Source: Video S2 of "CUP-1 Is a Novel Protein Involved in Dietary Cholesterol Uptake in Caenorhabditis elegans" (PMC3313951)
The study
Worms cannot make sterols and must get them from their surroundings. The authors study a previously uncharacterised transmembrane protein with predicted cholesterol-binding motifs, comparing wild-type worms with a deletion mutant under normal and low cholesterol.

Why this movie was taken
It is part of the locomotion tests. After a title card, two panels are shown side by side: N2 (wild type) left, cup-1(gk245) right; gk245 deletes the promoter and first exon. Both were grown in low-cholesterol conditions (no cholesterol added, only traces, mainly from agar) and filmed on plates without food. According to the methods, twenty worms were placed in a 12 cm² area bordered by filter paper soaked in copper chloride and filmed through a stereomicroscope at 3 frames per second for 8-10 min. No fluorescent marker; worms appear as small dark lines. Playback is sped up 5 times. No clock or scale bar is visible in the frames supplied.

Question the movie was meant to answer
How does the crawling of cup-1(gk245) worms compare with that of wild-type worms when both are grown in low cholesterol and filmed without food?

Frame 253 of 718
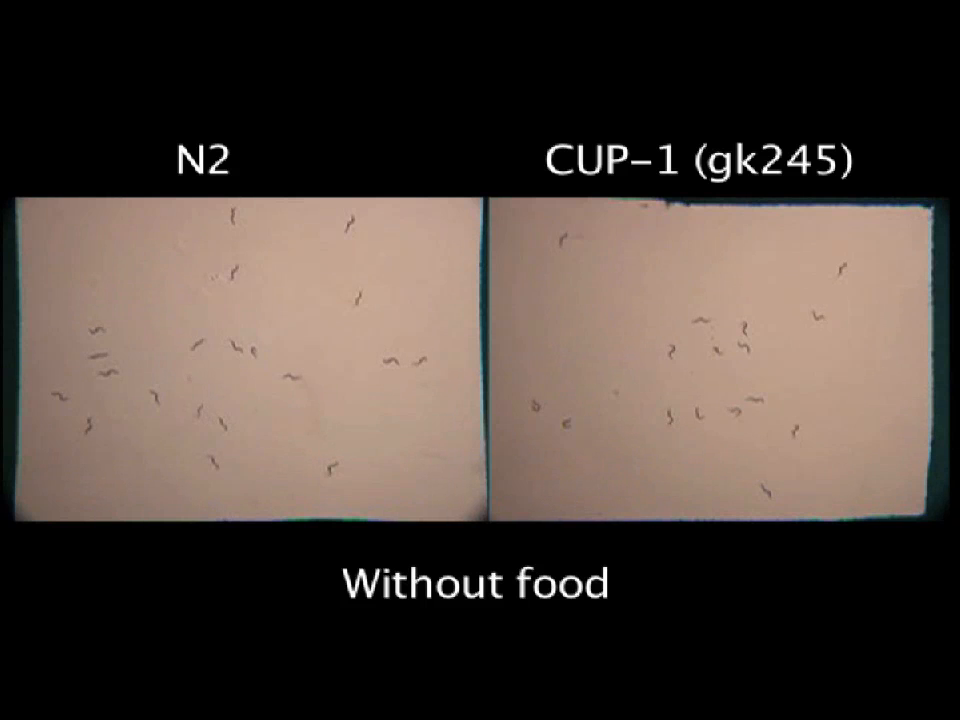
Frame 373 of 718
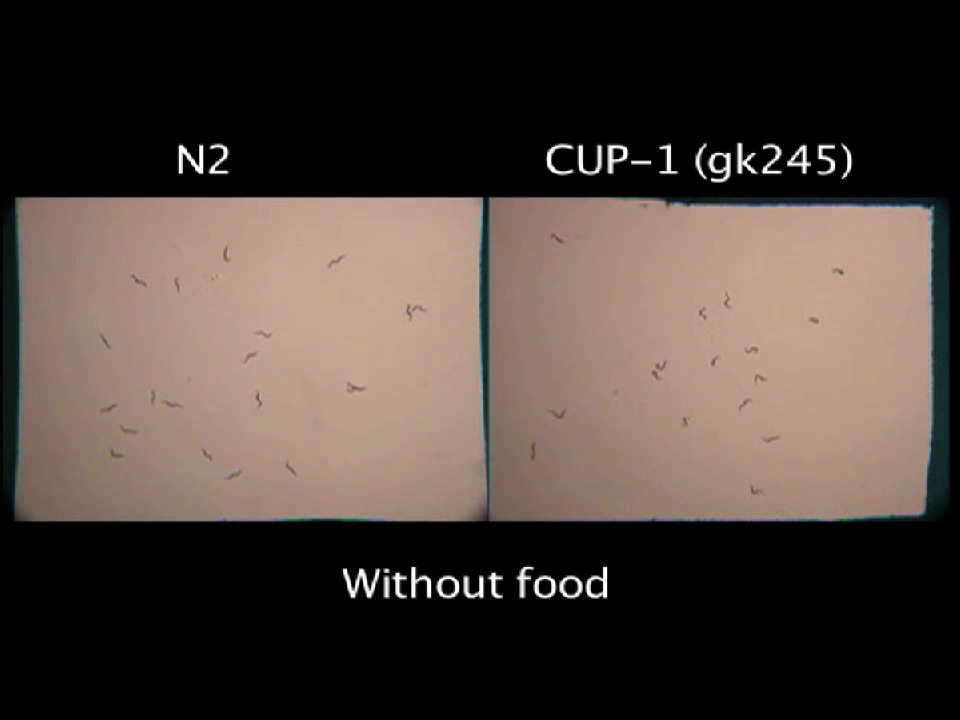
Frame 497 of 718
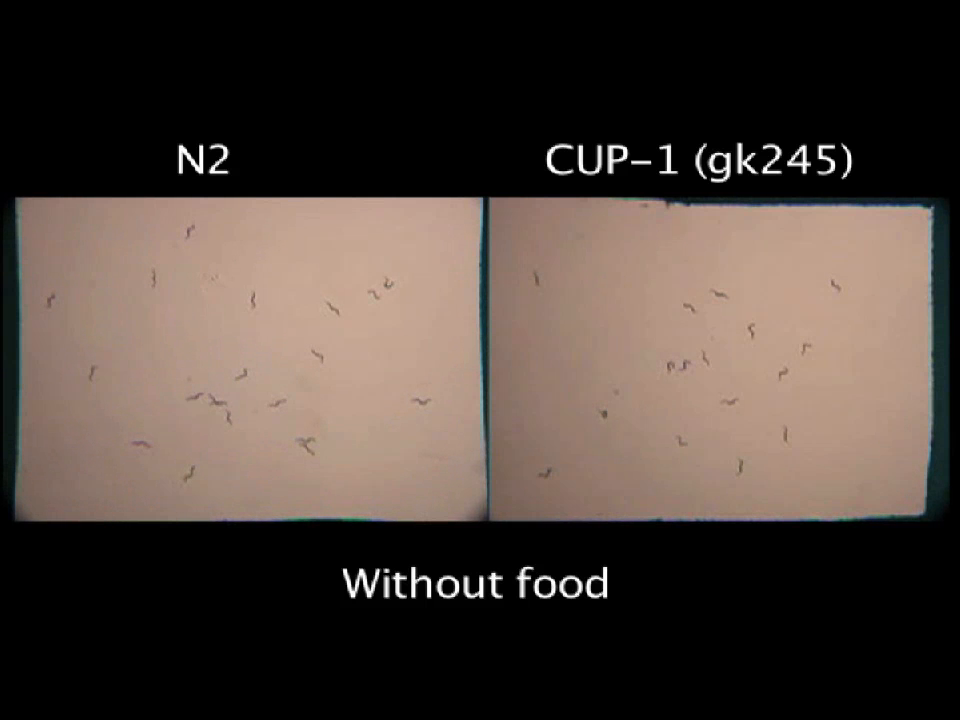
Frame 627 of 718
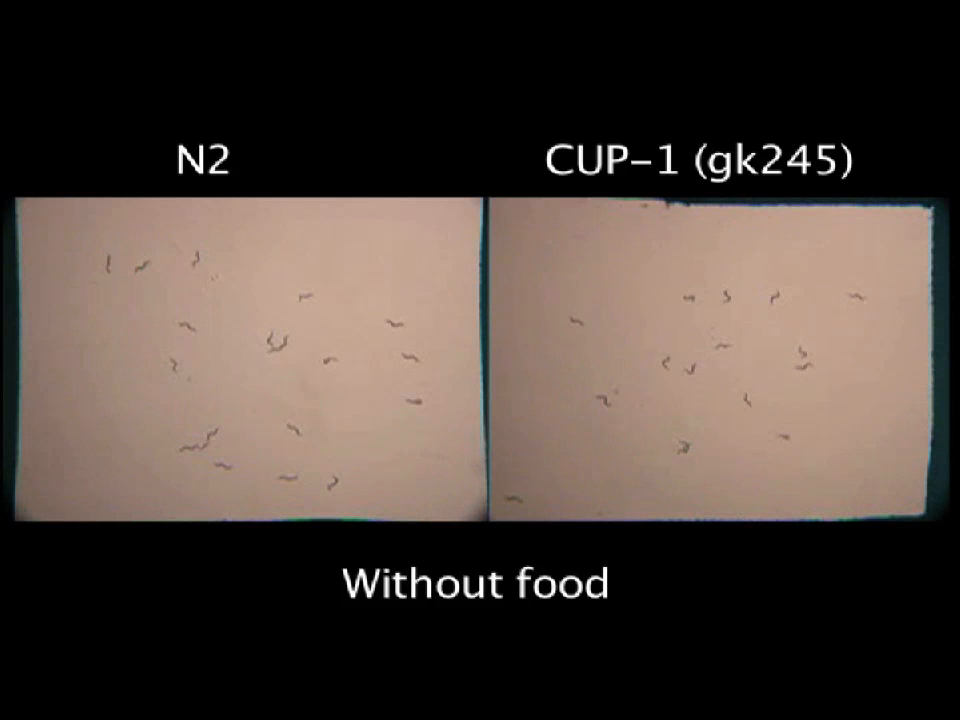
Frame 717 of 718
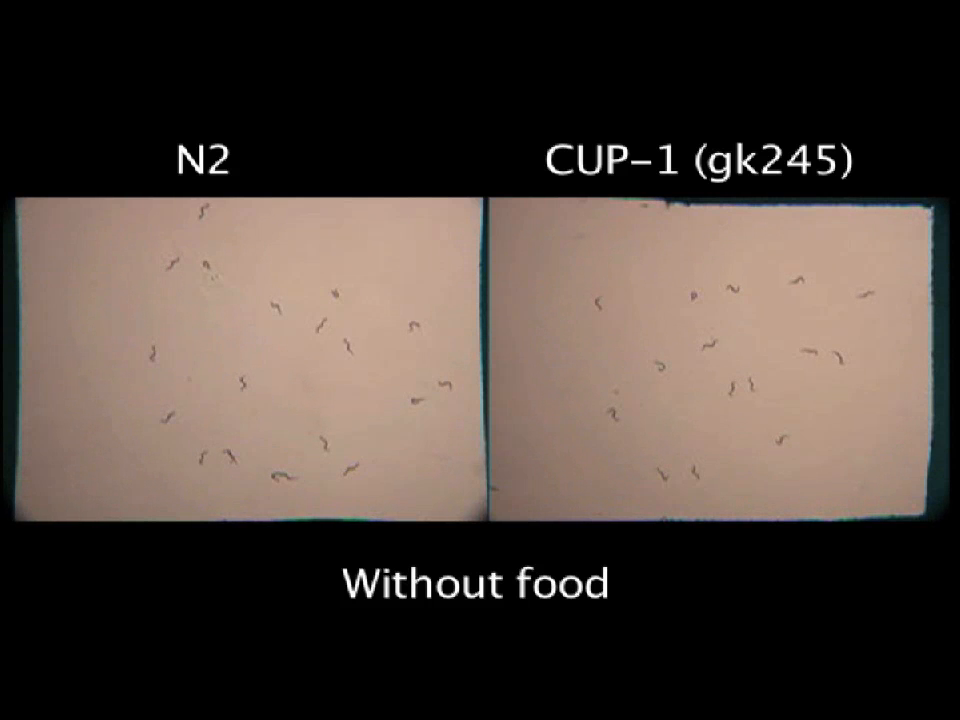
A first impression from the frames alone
One mutant switches from dwelling to a long run at near wild-type pace. Between about frames 159 and 349 this worm stays within roughly one body length of its start. From about frame 370 to 655 it crawls continuously, gaining roughly half a body length per 20 frames. That is close to the ordinary N2 pace, and it holds this for several body lengths. The notes recorded only two to three body lengths for it and treated near-normal mutant progress as brief. A sustained run means this animal's muscle and motor circuit can propel it almost normally. The mutant deficit may therefore lie partly in how rarely worms enter, or how briefly they keep, a running state. In other studies, worms off food move from local search to longer runs, so a delayed or less frequent switch is one possible explanation. One animal cannot establish this. Its speed was read by eye from sampled frames.

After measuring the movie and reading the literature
One mutant worm shuttles, then crawls away steadily
One of 14 cholesterol-uptake mutant worms shuttled back and forth and then crawled off steadily for about 47 seconds, as 3 of 11 wild-type worms also did in the same film, while the mutants as a group crawled more slowly even during their runs.

Two tests the interpretation needs could not be run: a fitted two-state model on long recordings, and a rescued strain. The clip lasts only about 93 seconds per worm (assuming 30 fps), with one plate per strain and an unknown time off food.

The animal itself is real. It was found in all 279 usable frames, without jumps or neighbours to swap with, and neither panel has frozen frames. Until about frame 350 it shuttles within 1.2 body lengths of its start. From 371 to 655 it crawls almost seven body lengths without reversing, at 0.48 body lengths per 20 frames, and then slows.

'Near wild-type pace' holds only loosely. Its best 47 seconds lie at the 37th percentile of wild-type windows per body length and the 23rd in pixels; 13 of 17 wild-type tracks do better even per body length. Two of the other 15 mutant tracks are also faster.

The pattern is ordinary. In strict order, staying local and then running occurs in 1 of 14 long mutant tracks, this worm, and 3 of 11 wild-type tracks, which also speed up as they leave. A constant random reversal rate of 2.1-2.5 per minute would usually produce such a stretch in one of 14 worms, although at 4 per minute only 54% of simulated clips do. Random reorientation has been proposed to explain apparent switches in wild-type worms off food (PMC12310198).

Does the worm show that the mutant's problem is starting or keeping runs? Partly. Inside runs mutants crawl at 0.57-0.71 of wild-type speed per body length, whichever way runs are defined, against 0.55-0.59 overall. Slow running is therefore the larger part. Yet mutants also spend less time in reversal-free bouts of 20 seconds or more (0.45-0.64 against about 0.8), and reverse about twice as often per minute, borderline in some settings. In the two other movies reversals per minute and reversal-free time do not differ. Per body length travelled, mutants reverse more in all three, which favours the first reader but is also expected if slow worms reverse on the same clock.

The source paper plots only average speed (Fig 3D, Fig S1D). Keyword passages contain nothing on reversals or runs, and my searches found no later analysis for this gene.

Conclusion: seen, one animal that shuttles and then runs at low-normal pace for its size. Inferred, ordinary search behaviour. Untested, whether cup-1 affects reversal control, and why these mutants crawl slowly.

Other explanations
1) Mutants enter a distinct run state rarely or keep it briefly (about 20%). For: less time in reversal-free bouts in S2, and more reversals per body length travelled in all three movies (S2 0.43-0.51 vs 0.15-0.16; S1 0.39-0.77 vs 0.18-0.29; S3 0.68-0.70 vs 0.30-0.40; p from 0.0003 to 0.11 by setting). Against: running is itself slow; per minute the excess is absent in S1 and S3 (all p above 0.3), as is the loss of reversal-free time; a per-length excess follows automatically if reversals are timed by a clock and worms are slow, and tracking jitter can add false turns in slow worms. The decisive test, a fitted two-state model on long recordings, could not be run: about 93 s per worm. 2) Delayed switch from local to global search (about 4%). Untestable, because time off food is unknown; against it, no significant trend and mutant 7 runs early. 3) Swap, splice or frozen frames (under 1%): checks against. 4) This animal is a less affected individual or of another stage: cannot be excluded; its length is near the mutant median or below, so it is not unusually large.

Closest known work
Nearest: PMC12310198 (Margolis & Gordus 2025, opened at passages). Same: off food, some worms abruptly go from frequent reorientation to long runs (about half of them), and random sampling of a reorientation rate can produce this without states. Differs: wild type, 45 min, reorientation rate. PMC4358340 (Calhoun 2014, opened at passages): abrupt local-to-global switch after about 15 min off food; same path pattern, longer scale. PMC3818405 (opened at passages): N2 off food for about 1 h; only a sizeable fraction move directionally. PMC3313951 (source, opened): same animals, average slowing only. PMC7195545 (opened at passages): chup-1 mutants in immunity; no locomotion passage found. PMC5714486 (not opened; abstract only): CHUP-1 does not transport dsRNA. What is left as new is only the run/reversal breakdown for this mutant.

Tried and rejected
First cropping used the wrong rows and followed other worms; redone. A fixed-lag reversal detector missed slow turns and was replaced by a path-based one, then tested at four settings. My earlier run criterion (1.5 BL) depends on speed; replaced by a time criterion as a check, and the search component survived in S2. My earlier claim that the focal worm's rise in speed was unexplained is withdrawn: the N2 switchers show it too. My earlier count of 4 of 11 N2 ignored order; it is 3 of 11 in order. N2 worm 5 looks like a switch in the plot but fails the strict limit (1.54 BL). S3 tracks are fragmented.

